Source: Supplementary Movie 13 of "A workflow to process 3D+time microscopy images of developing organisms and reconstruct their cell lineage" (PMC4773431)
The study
The authors build software (BioEmergences) that detects and tracks nuclei in 3D time-lapse images of live zebrafish, ascidian and sea urchin embryos, and a viewer (Mov-IT) that overlays the tracking on the raw images.

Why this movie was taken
It illustrates fate mapping in a sea urchin embryo (Paracentrotus lividus, specimen Pl1, matched by its frame interval), injected with H2B-mCherry (nuclei) and eGFP-HRAS (membranes) mRNA; no other treatment is described. Two-photon imaging, one panel, lateral view, animal pole up, starting at the 32-cell stage. Grey is a 3D rendering of the membrane channel. Dots are detected nuclei, sized by depth; short lines are paths over the next time steps. Colours were assigned by hand and carried along the lineage: cyan mesomeres, light purple large micromeres, dark purple small micromeres, red macromeres and later Veg1, yellow Veg2. The clock gives hours post fertilization, 4.39 to 9.45, about 207 s per frame. No scale bar.

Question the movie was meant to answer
Where are the descendants of each labelled cell population over time, and how are the populations arranged relative to one another?

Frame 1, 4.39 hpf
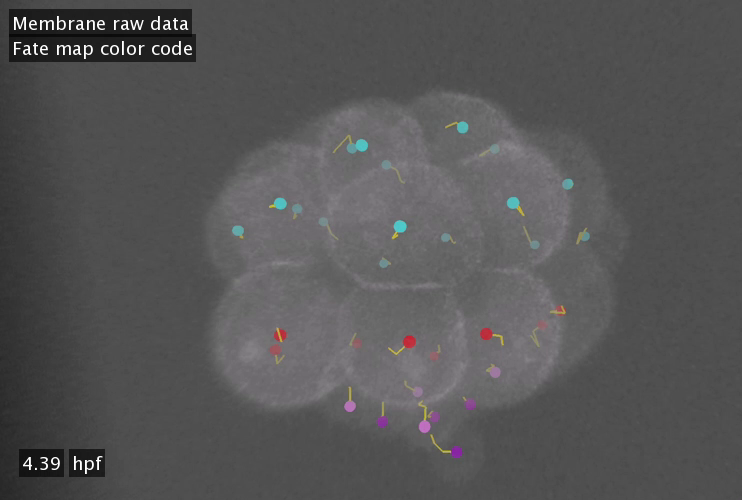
The embryo is an early cleavage-stage sea urchin whose fates are already biased along the animal–vegetal axis. Unequal cleavage has divided the egg cytoplasm into cells of different size and inheritance. In sea urchins generally, maternal β-catenin activity is highest vegetally, where it specifies the micromeres, and these then signal to the cells above. Mesomeres normally form ectoderm, including the neurogenic animal plate. Macromeres split into Veg1 (ectoderm and some endoderm) and Veg2 (endoderm and non-skeletogenic mesoderm). Large micromeres make the larval skeleton, and small micromeres join the coelomic pouches and contribute to the germ line. The labels follow lineage, not gene expression, so the movie tests where each population's descendants lie as cleavage builds the blastula.

The embryo now has its full 32-cell complement: 16 mesomere, 8 macromere, 4 large-micromere and 4 small-micromere nuclei, stacked in that order from animal to vegetal pole. Macromeres still form one population because the division separating Veg1 from Veg2 has not occurred. The eGFP-HRAS membranes show large, bulging blastomeres that flatten where mesomeres meet macromeres, so the cells adhere but do not yet form a smooth epithelium. The micromeres cluster beneath the macromeres, with one small cell protruding at the vegetal pole.

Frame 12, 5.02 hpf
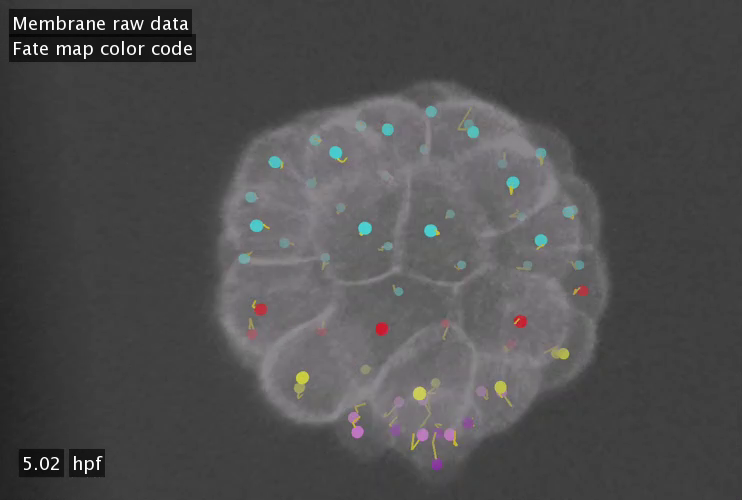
The embryo has passed through the sixth cleavage, the division that separates Veg1 from Veg2. Division is not synchronous: some mesomeres split by 4.73 hpf, macromeres over roughly 4.73–4.91 hpf, and large micromeres only by about 5.02 hpf. The four small micromeres have not divided, consistent with their known slow cycle. This gives about 32 mesomere descendants, 8 Veg1, 8 Veg2 and about 8 large micromeres, near the classic 60-cell stage.

Macromere spindles lie roughly along the animal–vegetal axis, so each makes an upper Veg1 and a lower Veg2 cell. Veg2 therefore sits against the micromeres, well placed for their signals, with Veg1 next to the mesomeres. Mesomeres divide in varied directions, some side by side.

Blastomeres round up for mitosis, opening gaps at their corners, and by 5.02 hpf the daughters flatten together along straighter boundaries. Renewed adhesion and cortical relaxation after mitosis probably drive this, an early step toward the blastula epithelium.

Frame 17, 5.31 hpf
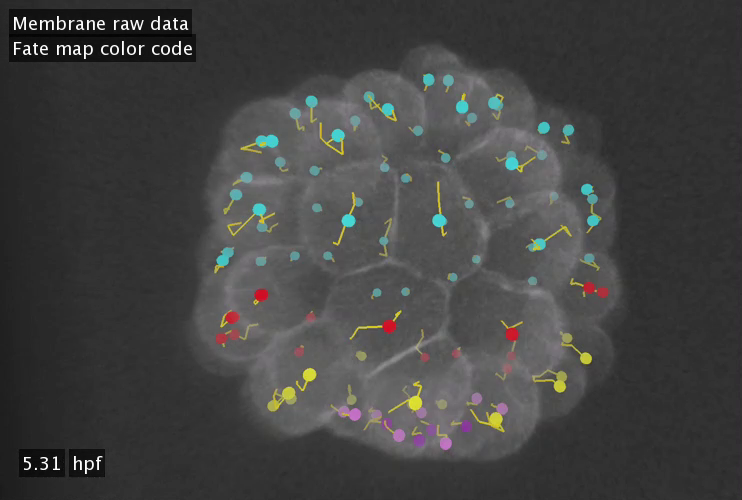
The embryo goes through a brief quiet interphase and then enters its seventh cleavage. Cells are most tightly flattened at about 5.08 hpf. Rounding starts on one flank, where mesomere, Veg1 and Veg2 cells already bulge at 5.14–5.19 hpf, and by 5.25–5.31 hpf it scallops the whole outline, edge nuclei shifting outward with it; raised cortical tension and looser contacts probably cause this. Mesomere nuclei rise from about 32 to roughly 50, and many Veg1 and Veg2 nuclei also double, roughly half an hour after their last division.

The front-facing mesomeres, Veg1 and Veg2 cells have not split yet, though their forked paths forecast division. Many sister pairs separate along the surface, which would widen the cell sheet without stacking it into layers.

The eight large and four small micromeres remain undivided, so the vegetal lineages lag. The protruding small micromere has drawn in by about 5.14 hpf, smoothing the vegetal pole, probably through renewed adhesion after large-micromere division. The populations keep their animal-to-vegetal order.

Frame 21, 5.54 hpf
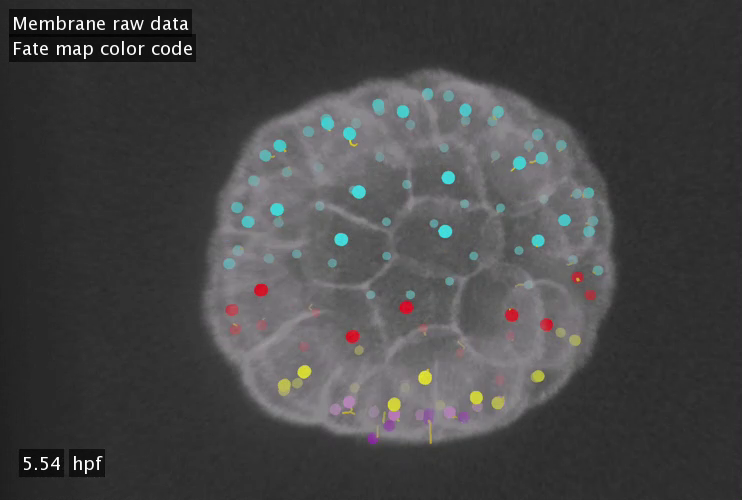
The embryo completes its seventh cleavage, then compacts into a smoother epithelium. The front mesomeres and a neighbouring Veg1 and Veg2 cell separate their nuclei by 5.37–5.42 hpf, and membrane visibly partitions the daughters about one frame later, as expected when cytokinesis follows chromosome segregation. A late Veg1 cell splits only at about 5.48 hpf.

About 64 mesomere descendants, 16 Veg1 and 16 Veg2 now accompany eight large and four small micromeres, close to the known 108-cell stage. The front Veg1 daughters lie mainly side by side, so Veg1 gains cells within its ring and keeps separating mesomeres from Veg2.

By 5.48–5.54 hpf the scalloped outline is smooth, while the late-dividing Veg1 pair still looks rounded. This repeats the earlier post-mitotic flattening, supporting the link to renewed adhesion and cortical relaxation.

One small-micromere nucleus reaches the vegetal edge by 5.54 hpf. It may be moving before division, though a tracking error is possible.

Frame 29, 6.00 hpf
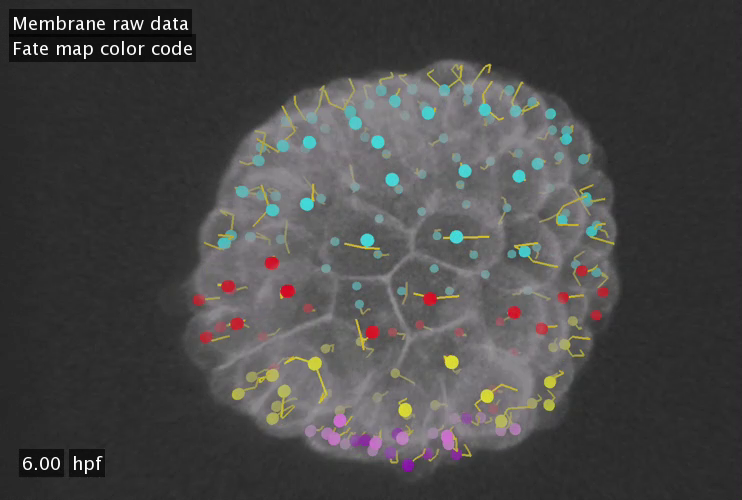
The micromere lineages now divide while the rest of the embryo enters its eighth cleavage. Micromere nuclei shift toward the outer vegetal surface from about 5.7 hpf. Large micromeres begin to double by about 5.88 hpf, and by 6.00 hpf they have risen from eight to roughly 16 nuclei, and small micromeres from four to about eight. This is the small micromeres' first division in the movie, after more than 1.5 hours; in sea urchins generally, they divide once to make eight cells [PMC4621380], then stay quiescent until gastrulation [PMC12673967]. The outward shift probably brings nuclei to the apical side for mitosis. It supports the earlier premitotic reading, although which small micromere lies at the very edge changes.

Veg1 and Veg2 cells on one flank separate their nuclei by 5.94–6.00 hpf, and some flank mesomeres follow, while front Veg1 cells and mesomeres have not split. Paths in the front mesomeres and in one front Veg1 cell run sideways, but a neighbouring front Veg1 cell's runs mainly animal–vegetally, so both forecast divisions lie within the sheet but along different axes. The surface scallops again, consistent with mitotic rounding. Division therefore varies by region even within one lineage, yet the animal-to-vegetal order persists.

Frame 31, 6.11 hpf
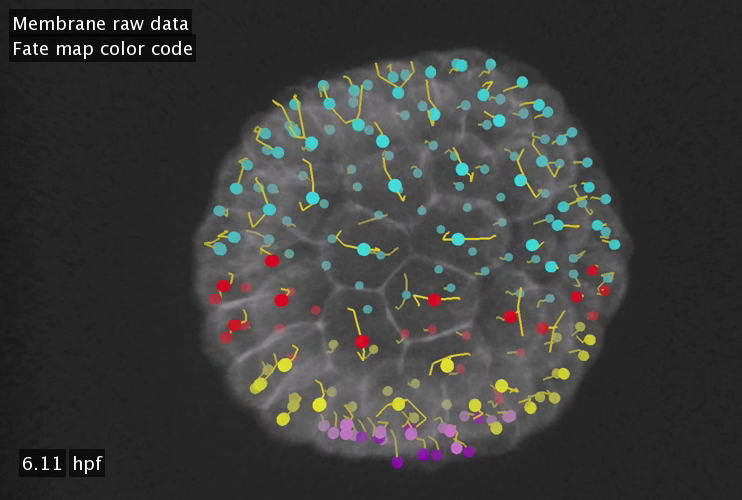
The eighth cleavage sweeps through the mesomeres and spreads through Veg1 and Veg2, but neighbours still do not divide together. Resolved mesomere nuclei rise from about 70 at 6.00 hpf to about 100 at 6.11 hpf, so most of the animal half divides in this interval. By 6.06 hpf a flank mesomere, a Veg2 cell and several mesomeres near the animal rim have each become two. A second Veg2 cell on the opposite flank follows by 6.11 hpf. The front equatorial mesomeres and front Veg1 cells still carry single nuclei. The equatorial mesomeres' paths and one front Veg1 path lie side to side, whereas other front Veg1 cells and more animal mesomeres have mainly animal–vegetal paths, so division within the sheet will probably enlarge it in both directions.

Flank cells that separated their nuclei earlier now show clear membranes between them, and the surface there is less scalloped, consistent with cytokinesis and post-mitotic flattening.

The micromeres appear to have finished dividing, with no clear further increase in either population. About four small-micromere nuclei still line the outer vegetal edge. Their paths point back inward, suggesting the mitotic shift toward the apical side is about to reverse.

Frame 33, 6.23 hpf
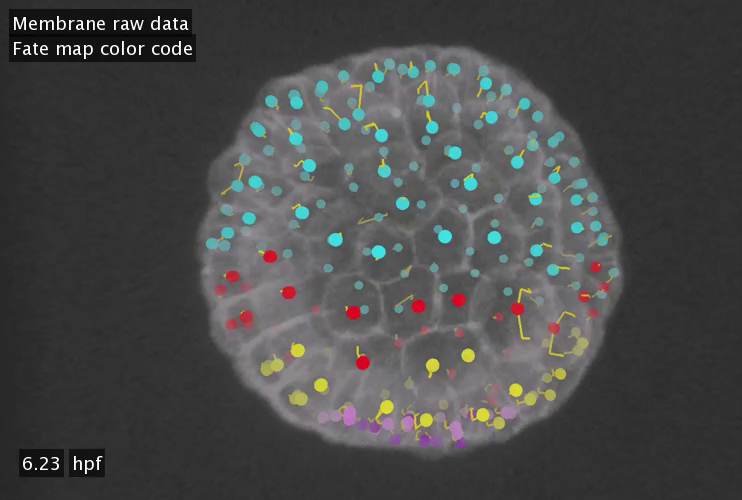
The eighth cleavage now reaches the front cells, and division axis decides how each population spreads. Both front equatorial mesomeres separate their nuclei side by side by 6.17 hpf, whereas more animal mesomeres split along the animal–vegetal axis by 6.17–6.23 hpf. Membranes between several sisters are clear by 6.23 hpf, as cytokinesis catches up. The large front Veg2 cell splits sideways by 6.23 hpf, after its Veg1 neighbours.

One front Veg1 cell divides sideways and the other animal–vegetally, as their paths forecast. The lower daughter of the second now sits level with Veg2, making Veg1 locally two tiers deep. In sea urchins generally, lower Veg1 lies nearer the endomesoderm signals and contributes endoderm; this split may begin that separation. A flanking Veg1 cell, still undivided, has a similarly vertical forked path.

Small-micromere nuclei draw back inward from the vegetal edge, confirming the expected reversal after mitosis.

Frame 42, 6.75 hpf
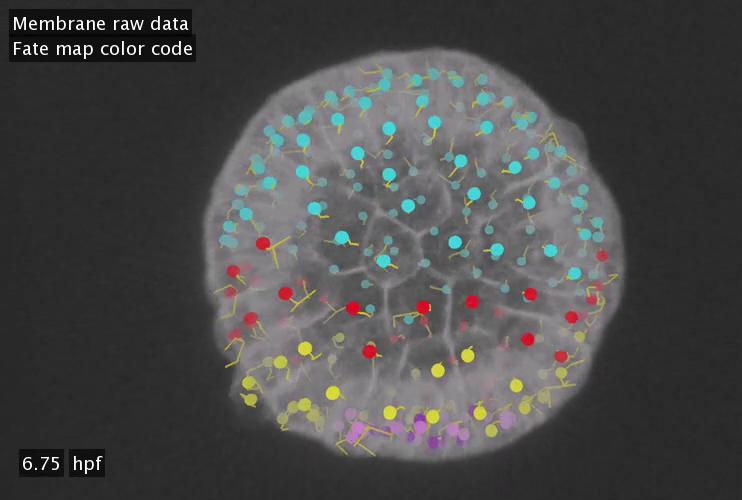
The embryo finishes its eighth cleavage, rests in interphase, then begins preparing for another division. Two Veg1 cells on one flank divide animal–vegetally by 6.34 hpf, confirming the vertical split forecast earlier. Veg1 is now two tiers deep in several places, although another front pair remains side by side. This places only the lower daughters next to Veg2, where they could receive stronger vegetal signals. A lagging animal mesomere separates its nuclei by 6.46 hpf.

Between about 6.40 and 6.57 hpf most nuclei barely shift, and flank cells stay closely packed within a smooth outline, their side membranes running radially like a columnar epithelium. By 6.69–6.75 hpf, Veg2 nuclei on one vegetal flank move toward the outer surface and a nearby patch bulges, as does a mesomere patch on the opposite animal flank. This fits renewed apical nuclear movement and mitotic rounding. Forked paths there and in some large micromeres forecast division, but no new wave of separated sisters is clear yet. Small micromeres show no clear increase.

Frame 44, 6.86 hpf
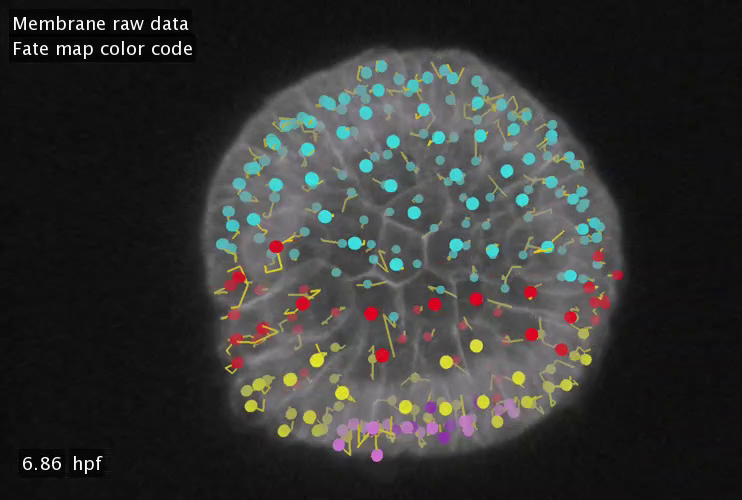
The embryo now begins its ninth cleavage, starting on the flanks. By 6.80–6.86 hpf, additional Veg2 nuclei appear in the vegetal flank patch that bulged before, and closely spaced new pairs appear among the animal mesomeres. Several flanking Veg1 cells follow by 6.86 hpf, confirming the renewed round. The Veg2 and mesomere bulges subside over the same interval, consistent with rounding giving way to post-mitotic flattening.

Front mesomeres and the front Veg1 and Veg2 cells mostly retain single nuclei, so location as well as lineage still accompanies division timing. Front membranes remain sharp and straight, as expected for tightly joined interphase cells.

By 6.86 hpf, two large-micromere nuclei reach the outer vegetal edge, with forked paths nearby but no clear doubling of their population. They are probably moving apically before mitosis, as in the previous micromere round. Small micromeres remain about eight, fitting their known pause, and all populations keep their animal-to-vegetal order.

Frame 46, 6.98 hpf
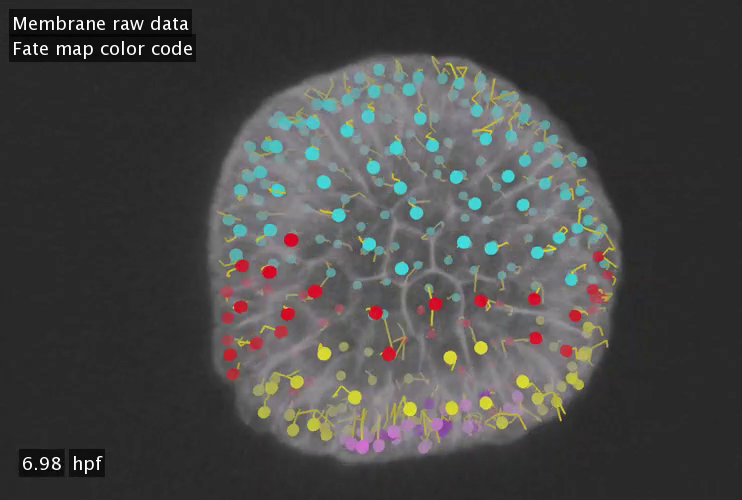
The ninth cleavage spreads through flank Veg1 and is about to reach the front. By 6.92 hpf the uppermost flank Veg1 nucleus and a neighbour nearer the front have each become two, one mainly along the animal–vegetal axis and the other obliquely. The flank surface is smoother by 6.98 hpf, consistent with post-mitotic flattening.

A front Veg1 cell keeps one nucleus, but its straight side membranes bow outward into a dome by 6.98 hpf. Cortical tension probably rises as it rounds for mitosis, and its path, extending both above and below the nucleus, forecasts a vertical division that would add another Veg1 tier. Neighbouring front Veg2 cells and mesomeres remain undivided.

More large-micromere nuclei gather along the outer vegetal edge, strengthening the reading of apical movement before mitosis. Doubling is still unclear. Their long inward paths forecast a return, probably after division, and are not yet evidence of ingression. Small micromeres show no clear division.

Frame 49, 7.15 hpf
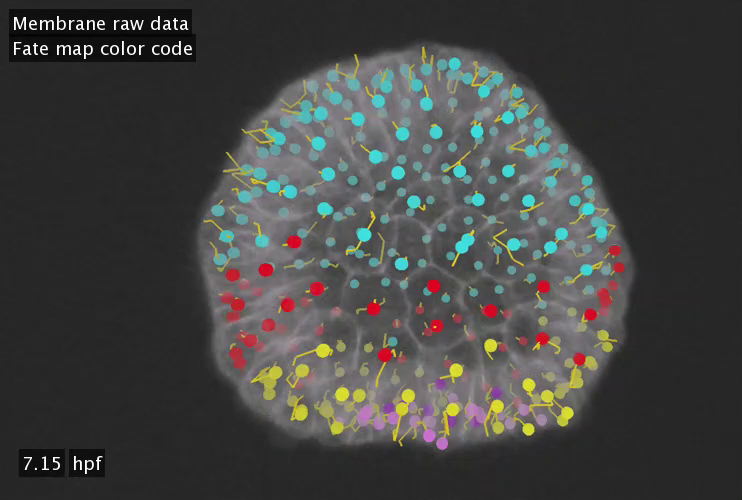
The ninth cleavage reaches the front, and the domed Veg1 cell divides along the animal–vegetal axis as forecast. It becomes nearly circular by 7.03–7.09 hpf, then lengthens as two stacked nuclei separate by 7.15 hpf. No clear membrane crosses between them yet, so this is probably anaphase before cytokinesis. The division adds a Veg1 tier without a cell leaving the sheet. Other front Veg1 cells keep single nuclei.

A front mesomere's nuclei separate obliquely at 7.15 hpf, while its neighbour, with a similar path, has yet to split. New closely spaced Veg2 pairs appear above the vegetal pole, one of them stacked animal–vegetally, so Veg2 also deepens locally.

Most large-micromere nuclei draw back from the outer edge by 7.03–7.09 hpf, though two lie there at 7.15 hpf. This matches the return seen after their last division, but overlap hides whether their number has doubled. Small micromeres show no clear increase. The populations keep their order.

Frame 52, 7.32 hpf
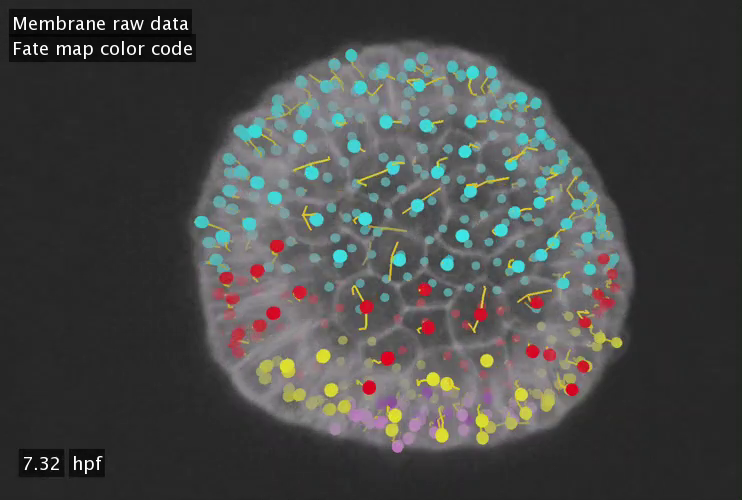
Front Veg1 and its neighbours now work through the ninth cleavage, and both division axes are used. The stacked Veg1 pair from 7.15 hpf gains a clear membrane between its nuclei by 7.26–7.32 hpf, confirming that cytokinesis followed anaphase. A second front Veg1 cell rounds at 7.21 hpf and splits near-vertically by 7.26 hpf, placing its lower daughter level with Veg2. A third, toward the opposite flank, instead splits sideways by 7.21 hpf, so Veg1 both deepens and widens. Another becomes nearly circular by 7.32 hpf, its vertical path forecasting a further tier.

The neighbouring front mesomere splits obliquely by 7.21 hpf. One Veg2 cell divides sideways by 7.26 hpf and another is just separating its nuclei at 7.32 hpf. More animal mesomeres remain single, with mostly sideways or oblique forecast paths.

The vegetal surface, flattened at 7.15–7.21 hpf, becomes rounder and smoother, probably as Veg2 cells tighten their contacts after mitosis; blastocoel pressure could also contribute. Crowding still hides whether large micromeres have doubled.

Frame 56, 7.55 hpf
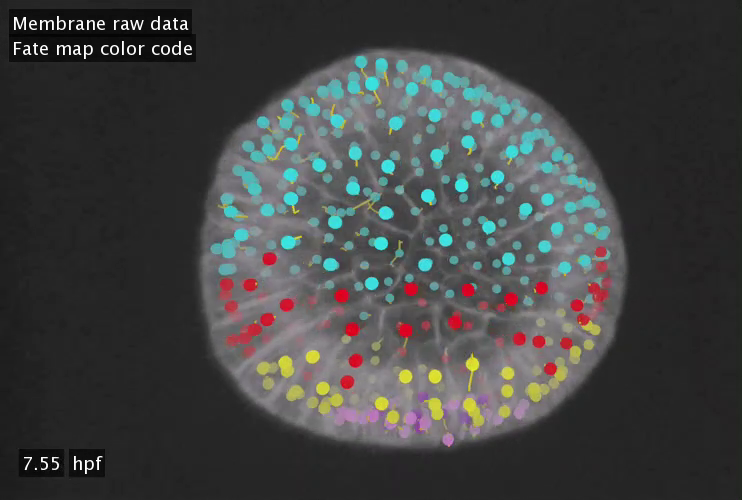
The embryo largely finishes its ninth cleavage and settles into a columnar blastula epithelium. Two front Veg1 cells split animal–vegetally by 7.38 hpf, confirming the forecast extra tier, while a neighbour splits sideways by 7.49 hpf, so Veg1 again both deepens and widens. Front mesomeres follow from 7.38 to 7.49 hpf, along sideways and oblique axes. The one bordering Veg1 divides animal–vegetally by 7.49 hpf, adding a mesomere descendant just above Veg1 without mixing the populations.

By 7.55 hpf most paths are short, as expected in interphase, and the outline is smooth. Flank nuclei that lay at the outer surface have drawn inward, and radial side membranes stand out more clearly, consistent with post-mitotic nuclear return and cells lengthening under renewed adhesion.

A few cells lag: some animal-flank mesomeres keep long paths, and a rounded front Veg2 cell remains single, its vegetal-pointing path suggesting a vertical division. One large-micromere nucleus reaches the vegetal edge, perhaps before a late mitosis; nothing shows ingression.

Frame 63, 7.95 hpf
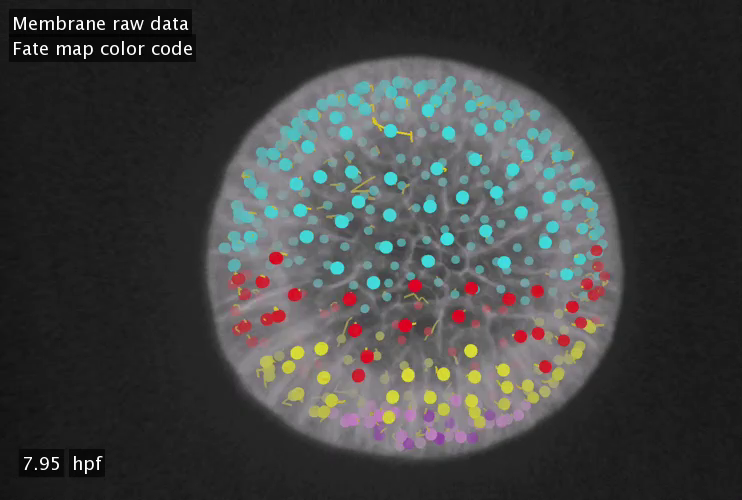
The embryo finishes nearly all of its lagging ninth-cleavage divisions, then consolidates as a nearly spherical, columnar blastula. The front Veg2 cell splits animal–vegetally by about 7.67–7.72 hpf, as forecast, stacking its daughters within Veg2. The long paths of the animal-flank mesomeres shorten as their nuclei draw inward, and the angular animal flank rounds out by 7.84–7.95 hpf. One mesomere near the animal pole still carries a single nucleus at 7.95 hpf, its sideways forked path forecasting a late division.

A nucleus-free band now lies beneath the outer surface, widest around the animal pole. Nuclei have probably moved basally for interphase in elongating cells, while renewed adhesion and blastocoel pressure smooth the wall.

The large-micromere nucleus at the vegetal edge retreats by 7.67–7.72 hpf; whether it divided is unclear. From about 7.84 hpf, several small-micromere nuclei line that edge, joined by one or two large-micromere nuclei by 7.90 hpf, with other large micromeres above and beside them. A companion section movie with the same clock shows a large-micromere descendant rounded against the outer surface at about 7.95 hpf, so at least some of these large micromeres are probably in a late mitosis. The central place of the small micromeres fits their known position in the vegetal plate [PMC9664562], though slight embryo tilt could contribute. Their number stays near eight, so their shift is probably not premitotic. No micromere descendants ingress.

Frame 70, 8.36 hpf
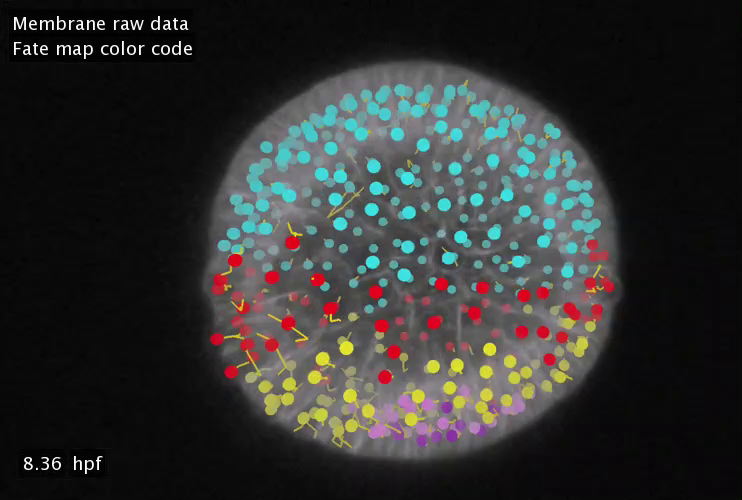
After a longer interphase, the embryo begins its tenth cleavage, again on one flank. Before that, the last lagging mesomere near the animal pole splits sideways by 8.01 hpf, closing the ninth round. Flank Veg1 and Veg2 cells led the ninth at about 6.8 hpf but resume only near 8.2–8.3 hpf, a longer gap than between earlier rounds. In sea urchins generally, cycles lengthen at blastula stages, partly through added gap phases.

Veg2 nuclei on that vegetal flank move outward by 8.13–8.24 hpf, and one in the bulging patch becomes a close pair by 8.30 hpf. Flank Veg1 nuclei move toward the outer surface by 8.30–8.36 hpf while their patch bulges, fitting apical movement and mitotic rounding, and their resolved number rises from about 16 to 23 by 8.36 hpf; Veg1 on the front and the opposite flank barely changes. One Veg1 cell nearer the front divides mainly animal–vegetally by 8.36 hpf; neighbouring forked paths forecast more divisions. A mesomere bulges from the opposite animal flank at 8.30 hpf and flattens by 8.36 hpf, where a close nuclear pair lies, probably new sisters.

Most front cells remain single, and the nucleus-free band persists around the animal pole, as expected for interphase cells with basal nuclei. Small micromeres stay near eight at the vegetal edge, supporting their settled position. No ingression is visible.

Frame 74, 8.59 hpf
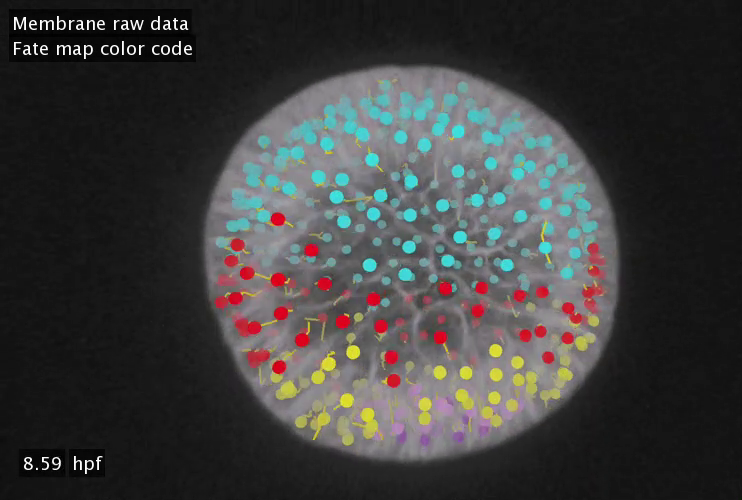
The tenth cleavage spreads through Veg1 and Veg2, moving from the leading flank toward the front. Two flank Veg1 cells each become two by 8.47 hpf, one obliquely and one mainly animal–vegetally. The uppermost front-flank Veg1 cell splits obliquely by 8.53 hpf, its sisters moving apart by 8.59 hpf, and a neighbour divides sideways by 8.59 hpf. Mixed axes thus continue to widen and deepen Veg1. Nearer the vegetal pole, a Veg2 nucleus at the outer surface becomes a close pair by 8.41–8.47 hpf, again fitting mitosis on the apical side. The bulging Veg1 flank smooths out by 8.47–8.53 hpf, consistent with post-mitotic flattening.

A front Veg1 cell then rounds up. Its straight side membranes become an arch by 8.59 hpf while its nucleus shifts vegetally. This resembles the doming before the ninth cleavage, and its mostly vertical forked path forecasts an animal–vegetal split.

Most front mesomeres and Veg2 cells remain single, although one mesomere on the flank opposite the dividing Veg1 cells now has a long animal–vegetal path. Micromere descendants remain in the vegetal wall; their fainter markers probably reflect denser membrane rendering, not ingression.

